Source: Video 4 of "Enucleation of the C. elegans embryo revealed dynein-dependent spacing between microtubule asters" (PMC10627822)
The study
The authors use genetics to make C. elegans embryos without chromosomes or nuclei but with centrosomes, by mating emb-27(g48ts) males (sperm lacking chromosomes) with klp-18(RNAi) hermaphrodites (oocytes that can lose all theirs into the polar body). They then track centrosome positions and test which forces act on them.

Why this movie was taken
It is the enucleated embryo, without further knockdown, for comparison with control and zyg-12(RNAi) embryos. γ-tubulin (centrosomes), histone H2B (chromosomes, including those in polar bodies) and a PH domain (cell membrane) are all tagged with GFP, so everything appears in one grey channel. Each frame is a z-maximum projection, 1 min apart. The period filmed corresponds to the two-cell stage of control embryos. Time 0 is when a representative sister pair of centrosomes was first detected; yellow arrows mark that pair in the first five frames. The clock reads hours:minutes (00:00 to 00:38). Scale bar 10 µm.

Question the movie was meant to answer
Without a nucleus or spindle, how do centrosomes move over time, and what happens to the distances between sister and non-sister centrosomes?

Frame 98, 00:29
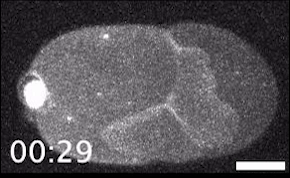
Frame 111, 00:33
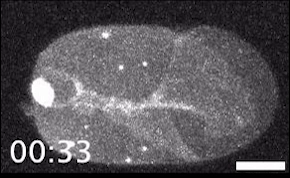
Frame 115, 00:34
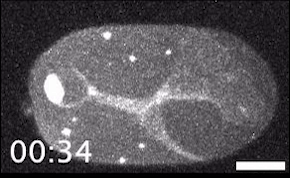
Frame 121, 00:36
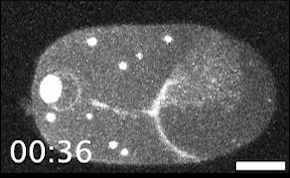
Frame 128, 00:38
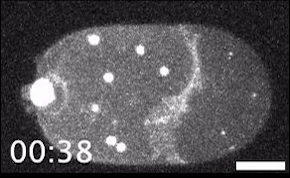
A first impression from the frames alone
Possible chiral counter-rotation of the compartments without chromosomes or spindle. Seen: as the lengthwise anterior furrow forms, dim posterior cytoplasm lies toward one lateral side at 00:29-00:32, shows on the opposite side at 00:34-00:36, and fills the posterior again at 00:38. The transverse membrane alternates between sharp edge and face-on haze, and the polar body moves over 4 µm, later inward and partly back. Centrosomes shift by unequal amounts. Known: in normal embryos, chiral counter-rotating cortical flows accompany AB-lineage divisions and help skew cells. Inference: the actomyosin chirality programme may run here without a spindle. Rolling of the whole embryo in the eggshell, or pressure-driven deformation, could look the same in projection.

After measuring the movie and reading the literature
Chromosome-free embryo tilts and swings back during furrowing
In one worm embryo without chromosomes, the dim rear compartment appears displaced to one side, then the other, and largely returns while a temporary lengthwise furrow forms and fades, but this flattened movie cannot show whether the motion is a handed twist, a roll of the whole embryo or a change of shape.

Untested here: cortical flow, handedness, three-dimensional motion and the role of myosin. The movie shows a displacement, not its cause.

In normal worm embryos the anterior cell, AB, divides across the egg and its daughters skew, pushing the posterior cell aside. Does something similar occur with centrosomes but no chromosomes, and is it a handed counter-rotation?

In this one embryo the movement is real. Dim posterior cytoplasm stayed central for 29 time points (centroid -3 to +2 px), moved up at 00:29-00:31 (-11 to -6), down at 00:34-00:36 (+11 to +13), and had largely returned at 00:38 (+4). Another metric on the same images agrees; a third supports the upward phase in only one frame. A lengthwise furrow began at 00:26, spanned the anterior at 00:30-00:35 and was gone at 00:38. The polar body jumped 4.3 µm in one minute as the swing began, then moved 4.5 µm inward and partly back.

Control AB division also tilts the interface and overlaps the dim cell, with a smaller shift (-8 to +4 px). By eye, two of three other enucleated movies tilt (Videos 2 and 9; Video 7 is unclear), but their measured shifts are mostly small, at most +5 and one +9 px during the tilts. None of the five movies opened repeats the large two-sided swing, and neither tilting enucleated embryo shows a full lengthwise furrow.

I lean, at about even odds, to tension of the transient furrow acting within a rigid shell, as published for dividing AB (PMC11194556). Timing fits here, but the side changes while the furrow persists, and tilting elsewhere without a full lengthwise furrow argues against it. Chiral flow, which skews normal AB (PMC7394549), cannot be judged. Rolling is serious: the furrow sheet turns edge-on and inner centrosomes move with the bright lobe. Their apparent rolls differ (-2 to 42 degrees), yet centrosomes move by themselves, so rolling is not excluded.

The source passages read do not describe the event; the paper says cytokinesis fails, and Figure 2B stops at 21 minutes. Supplementary figures S2 and S4, which concern enucleated embryos, were not opened. Searches found no direct report, which is weak evidence.

What remains is one case: an AB-like displacement without chromosomes, and with no spindle visible in these markers, that reverses as the furrow regresses. Myosin imaging in full stacks of several embryos, with eggshell-fixed marks, would separate the causes.

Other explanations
(a) Chiral counter-rotating flow, alone or with ring tension: about 20%. FOR: AB-lineage divisions show it, and AB skew depends on NMY-2, with spindle elongation unchanged (PMC7394549). AGAINST / UNTESTED: no cortical flow, no handedness, no opposite motions on one face measured.
(b) Rigid rolling of the whole embryo, alone: about 20%; also a likely component. FOR: the furrow goes from oblique sheet (00:30-00:32) to edge-on (00:34-00:35), and inner centrosomes move the same way as the lobe; the cited ring work describes whole-embryo rotation. AGAINST, weakly: apparent rolls of about 22, 42, 25 and -2 degrees (radius 65 px, arithmetic) and a 7.8 µm posterior shift of one centrosome. Centrosomes move by themselves, a limb marker is insensitive, and a polar body on the opposite face should move oppositely, so rolling is not excluded.
(c) Pressure-driven or volume deformation, with projection overlap: about 10%. Projection alone explains sharp/haze alternation, not the centroid swing.
(d) Splices, drift, scaling: not supported; centred for 29 time points, outline steady by eye, anterior reference 115-122 over 00:28-00:38.

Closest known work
Nearest: PMC11194556 (opened, passages): ring tension rotates dividing AB, P1 and the whole embryo in the shell; same cell and stage, but with chromosomes, spindle and successful division. PMC7394549 (opened, passages): AB skew by chiral NMY-2 flow, spindle elongation unchanged, skew persists in lin-5/gpr-1/2 RNAi; has chromosomes, cortical marker and handedness. PMC6803361 (opened, passages): compression-induced rotational flow needing astral but not central-spindle microtubules, with furrow dissolution; mainly one-cell, nucleated. PMC4269833: abstract only. Left as new: one chromosome-free embryo with a large displacement that reverses as a furrow regresses. Searches found no direct report.

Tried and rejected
Rigid-roll test from polar body and centrosomes: unequal apparent rolls, too few surface fiducials, undecided. Automatic-mask upper-lower metric: mask and membrane haze intrude, and it supports the first phase in one frame only; reported, not discarded. Fixed-ellipse centroid: ellipses set by eye; bright nuclei make it unusable in V5. Handedness and depth order: not recoverable from z-maximum projections with unknown viewing side. V7 and V5 as controls: unsuitable.

